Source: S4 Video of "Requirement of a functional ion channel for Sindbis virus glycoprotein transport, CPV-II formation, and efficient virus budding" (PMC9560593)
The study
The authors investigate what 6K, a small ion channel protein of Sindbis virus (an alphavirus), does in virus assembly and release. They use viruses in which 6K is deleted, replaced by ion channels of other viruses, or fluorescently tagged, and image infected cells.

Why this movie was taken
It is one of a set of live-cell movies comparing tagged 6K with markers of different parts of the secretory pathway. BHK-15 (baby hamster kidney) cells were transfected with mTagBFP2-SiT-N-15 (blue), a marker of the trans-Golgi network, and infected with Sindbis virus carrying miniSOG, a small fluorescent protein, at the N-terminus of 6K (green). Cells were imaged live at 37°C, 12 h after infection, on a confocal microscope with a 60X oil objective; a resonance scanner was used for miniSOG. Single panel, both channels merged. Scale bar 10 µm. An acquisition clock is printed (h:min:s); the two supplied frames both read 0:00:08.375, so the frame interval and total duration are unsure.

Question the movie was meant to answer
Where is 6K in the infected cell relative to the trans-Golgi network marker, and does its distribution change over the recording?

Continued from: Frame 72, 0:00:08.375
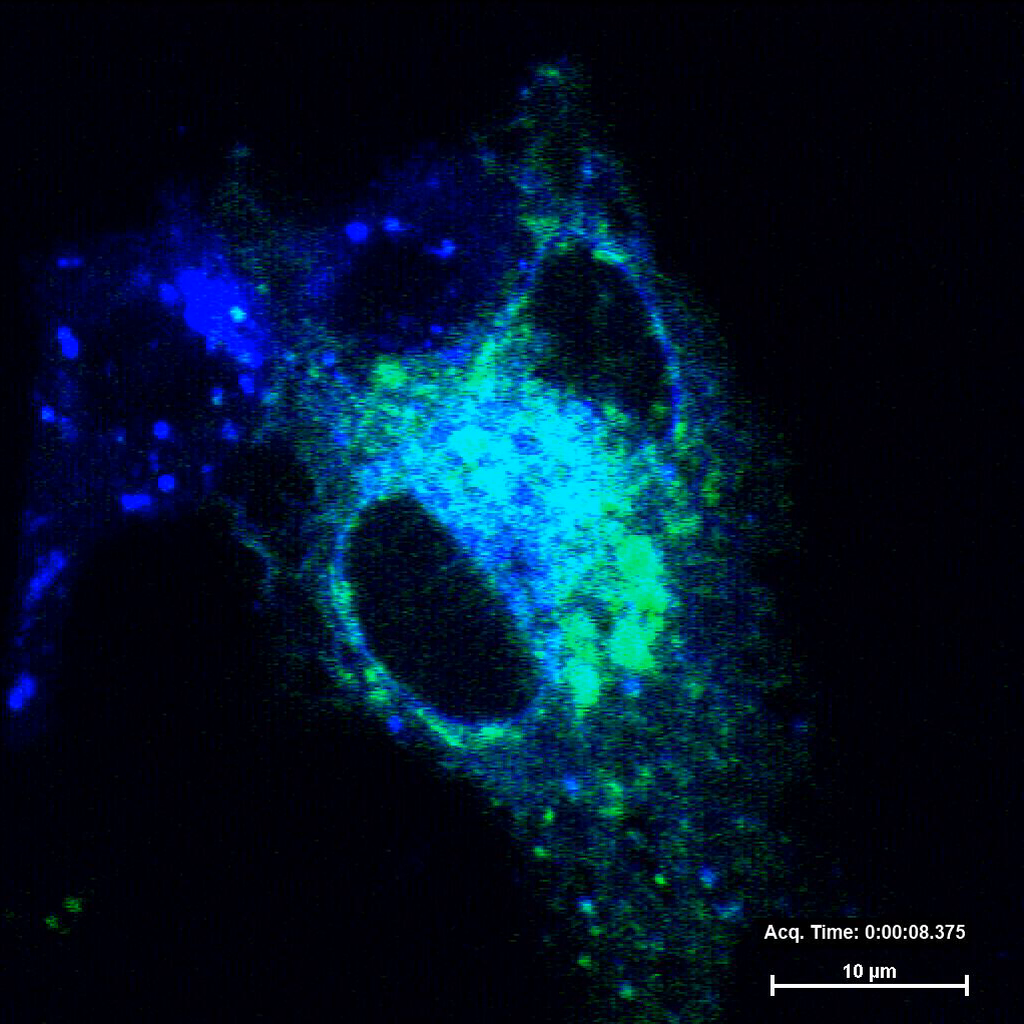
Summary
Sindbis virus uses the host's secretory membranes to make and mature its spike proteins. From other work, 6K enters at the ER, and spikes then travel through the Golgi to the plasma membrane. From 8.4 to 82.7 s, the infected central cell (one binucleate cell or two pressed together) kept its main 6K pool in place: overlapping SiT between the nuclei, lining the nuclear envelopes and filling lobed, SiT-poorer bodies. A steady pool can still have cargo passing through it. Most sharp peripheral 6K puncta moved slowly, but two drew together from about 2.5 to 0.5 µm by 51 s and then parted, and at 71–76 s a punctum carrying both markers pulled about 1.1 µm away from a 6K neighbour.

Smaller organelles remodelled more. In the left neighbour, SiT bodies along the outer edge separated and reconnected, with a thin strand at 69.3 s. A small SiT–6K organelle grew a tail from about 36 s, and both markers shifted about 1.5 µm along it, mostly between 45 and 49 s. It was round by about 53 s, had extended again by 58–60 s and was round by 82.7 s. Each image appears to blend about eight seconds, so fast carriers are lost and these speeds are approximate. The return to 8.4 s is looping, not recovery.

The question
The movie answers this partly. 6K overlaps SiT strongly in the mass between the nuclei, consistent with 6K in or near the trans-Golgi, but it is not confined there. Nuclear envelopes, lobed bodies and peripheral puncta also carry 6K, often with less SiT. Frames at 8.4, 20.8, 44.5 and 69.3 s all show this, so the overall distribution does not change over about 74 s. Two small organelles, one in each cell, moved with both markers, suggesting some joint trafficking. Overlap at confocal resolution cannot prove a shared membrane, SiT is too bright in the mass to resolve, and SiT on the nuclear envelope makes it an imperfect trans-Golgi marker here. Blending, bleaching with display compensation, and the short recording limit conclusions about fast carriers, 6K amounts and slower redistribution.

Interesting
1. The lobed bodies hold abundant 6K but less SiT throughout. They could be clustered Golgi-derived cytopathic vacuoles or ER aggregates of tagged 6K. At up to about 3 by 8 µm they are far larger than single type II vacuoles (100–400 nm by 1–2 µm, PMC8399458), and the companion movie shows thick 6K-rich bodies overlapping an ER marker, which favours ER. I am confident of the marker difference, not the identity. Correlative electron microscopy using miniSOG, with E2 and ER labels, would test this.

2. SiT is broad and lines the nuclear envelopes in the 6K-rich cell, but forms a compact Golgi in the left neighbour. Infection may disrupt the Golgi or retain SiT in the ER; overexpression or fused cells could also explain it. The contrast is clear, the cause uncertain. Compare endogenous Golgi markers in infected and mock cells, matched for SiT expression and nuclear number.

3. A 6K spot persists on the left neighbour's Golgi. It could mark early infection, uptake from the infected cell, overlying material or the cell's own flavins, since miniSOG is a flavoprotein. Persistence is fairly certain, origin is not. Uninfected cells imaged at the same settings, z-stacks and viral RNA staining would help.

